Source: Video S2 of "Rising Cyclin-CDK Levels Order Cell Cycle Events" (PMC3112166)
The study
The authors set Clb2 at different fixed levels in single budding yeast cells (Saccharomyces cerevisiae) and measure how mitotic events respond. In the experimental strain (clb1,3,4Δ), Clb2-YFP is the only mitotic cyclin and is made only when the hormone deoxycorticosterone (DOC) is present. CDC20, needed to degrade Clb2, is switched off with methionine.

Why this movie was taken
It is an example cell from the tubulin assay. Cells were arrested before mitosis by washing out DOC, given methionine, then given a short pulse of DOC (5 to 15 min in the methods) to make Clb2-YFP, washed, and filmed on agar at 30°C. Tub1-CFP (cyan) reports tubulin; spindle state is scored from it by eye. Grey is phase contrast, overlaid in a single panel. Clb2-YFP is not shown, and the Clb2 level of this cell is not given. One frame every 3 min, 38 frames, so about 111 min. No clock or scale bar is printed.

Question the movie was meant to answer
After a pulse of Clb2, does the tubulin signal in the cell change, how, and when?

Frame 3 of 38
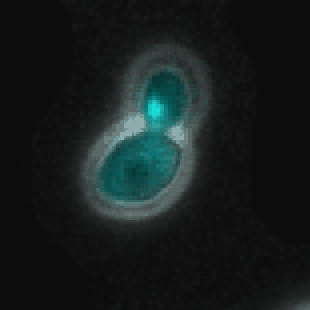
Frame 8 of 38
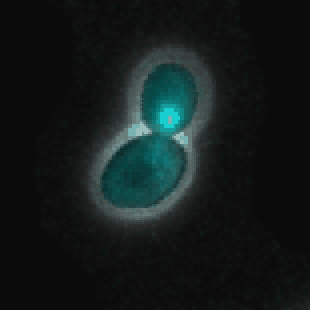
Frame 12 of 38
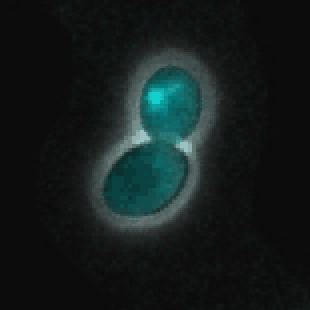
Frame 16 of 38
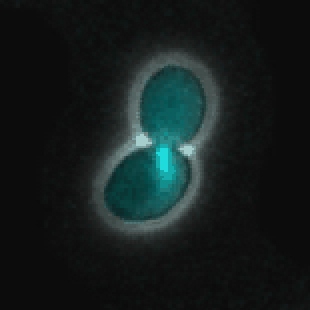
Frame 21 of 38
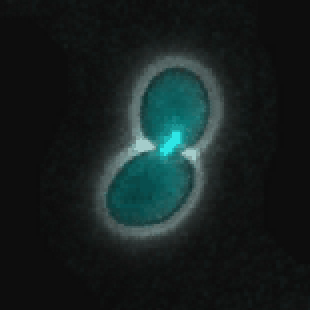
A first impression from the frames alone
The change to a bar coincides with the change from bud-confined to neck-centred positioning. Seen: in frames 1-9 and 11-13 the Tub1-CFP focus lies at the neck or in the bud, never in the mother, and over frames 11-13 it moves toward the bud tip. At frame 14, when the bar is first clear, it is at the neck; by frame 16 it is in the mother, and afterwards it mostly straddles the neck. Established: both poles of a bipolar spindle can carry cytoplasmic microtubules that reach opposite cortices. Inference: with unseparated poles, bud-directed forces may dominate, and separation would give the mother an opposing handle. The loss of bud confinement could then be a position-based readout of pole separation even though the poles are not resolved. Alternatively, Clb2 could change the cortical motors directly, with both changes following separately.

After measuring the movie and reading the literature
Spindle starts crossing the bud neck when bar-shaped
In one arrested yeast cell the tubulin spot stayed at the neck or in the bud for about 39 minutes, then became a bar and began lying across the neck or entering the mother; this is one event, and short spindles arrested without Cdc20 are already known to move this way.

The causal claim could not be tested: poles are not resolved, no other movie opened contains the step, and this cell's Clb2 level is not given. What follows is one transition in one cell.

Depleting Clb2 leaves replicated DNA and unseparated spindle poles. Supplying Clb2 separates them, and the tubulin dot becomes a bar. The first reader noticed that the structure also changes place then.

That is seen. None of the measured focus lies in the mother in 12 of 12 frames before the bar. It sits 0.7-1.1 µm inside the bud, then travels to 2.6 µm by frame 13. It returns 2.2 µm at frame 14, the largest step in the movie, and position, mother fraction and shape all give frame 14 as best change point. Two frames later it is 99% in the mother. Afterwards 23 of 25 frames are closer to the neck or mother than any of frames 2-9.

Several measurements limit the interpretation. The bar is almost wholly in the bud in 4 of 25 frames and mostly in the mother in only 5. About half the variance in position lies within the states. Lengthening alone would carry 7 of 8 early foci across the neck, and 7 of 25 later frames go no further than that could explain; 18 do. The authors allow up to 9 minutes to recognise a spindle because of focus, so separation could precede the move. Position in one frame therefore cannot report pole state.

Other movies help little. In S4, where a bar is already present, it moves repeatedly between lobes, with roughly 12 side changes in 39 frames by a rough neck estimate. In S5, a different cycling strain, a focus lies in the mother, so no general rule about foci follows.

The likeliest account joins two known states. The old pole contacts the bud first, and the new pole gains astral microtubules only after about 1 µm of spindle. Without Cdc20, formed spindles shuttle through the neck: about 38% of MET3-CDC20 cells showed complete displacement within 15 minutes. A mother-directed pull from the second pole is inference; no mother-side astral microtubule is resolved. Direct Clb2 action on Kar9 or dynein is equally untested.

Fig 3A prints this cell, with the dot in the bud at 33' and bar at the neck at 42', but the passages read do not discuss position. What remains new is the timing in one cell.

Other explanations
1. Geometry plus chance, about 15%. A longer rod near the neck must cross it, and the frame 13-14 jump is the return of an excursion that happened to coincide. For: 7 of 8 early frames would cross by lengthening alone; n = 1. Against: 18 of 25 later frames go beyond the largest predicted crossing, and the centre itself moves 0.75 µm even without the excursion.
2. Clb2 acts directly on Kar9, dynein or the cortex, with bar formation in parallel, about 15%. For: cyclin-CDK regulates Spc72 and Kar9 asymmetry. Against: nothing in this movie; it is simply not separated from the best account.
3. A short spindle already existed before frame 14, end-on or unresolved. Not exclusive of the others. For: the authors need up to 9 min to score a spindle because of focus, and use 2x2 binning; the aspect-ratio change-point fit is nearly as good at frame 13. Against its being present throughout: aspect ratio at most 1.36 in 12 of 12 frames. Present throughout, about 5%; a start 3-9 min early is quite possible and would place separation inside the bud excursion, before the position change.
4. Bud growth opening the way, under 3%. Bud area 4475 px at frame 13 and 4424 at 14: no step.
5. Drift or display: excluded by the neck reference and unsaturated signal.

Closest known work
Nearest: PMC5365125 (opened). MET3-CDC20 arrest, Tub1-GFP and Spc42-CFP: in 15 min ~38% of cells showed complete spindle displacement between domains and ~49% displacement of one end; both ends in one domain 26%, opposite sides 35%, one end at the neck 39%; abrupt shifts within 1-2 min. Same Cdc20 block and same behaviour as frames 14-38. Differs: no Clb2 control and no dot-to-bar step.
PMC7470843 (opened, passages): old pole contacts the bud first, new pole gains astral microtubules after ~1 µm; S-phase CDK enforces this. Same proposed mechanism; no Clb2 pulse or neck-crossing test in the passages read. It cites Shaw 1997 and Segal 1998, 2000, which I did not open.
PMC7895971 (opened, passages): Kar9 symmetry in early bipolar spindles, Cdk1/Clb4 control. Begins after the bipolar state.
PMC2865516 (opened, passages): Clb/Cdc28 separates poles through kinesin-5; explains the bar, not its place.
PMC8699587 (opened, passages): review; nothing on this step in the passages returned.
Left as new: only the single-cell timing, that mother entry began at the dot-to-bar step after a Clb2 pulse, in 1 cell.

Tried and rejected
A check's neck threshold misplaced the neck in frames 5 and 7, so a check values are used for position. Frame 1's automatic neck is wrong in a check. The mother-fraction lists in a check used a wrong column; a check replaces them. The high step-to-step correlation before the change (0.78, against 0.11 after) comes from 12 points and includes the 10-13 excursion, so no weight is put on it. S4 neck estimate jitters (x = 257-297 px), so its lobe counts are approximate. S5 shows a tubulin focus in the mother of small-budded cells: this goes against any general rule that an unsplit focus keeps to the bud, but it is a cycling strain and its pole state is unresolved, so it limits the claim to this block rather than refuting it.

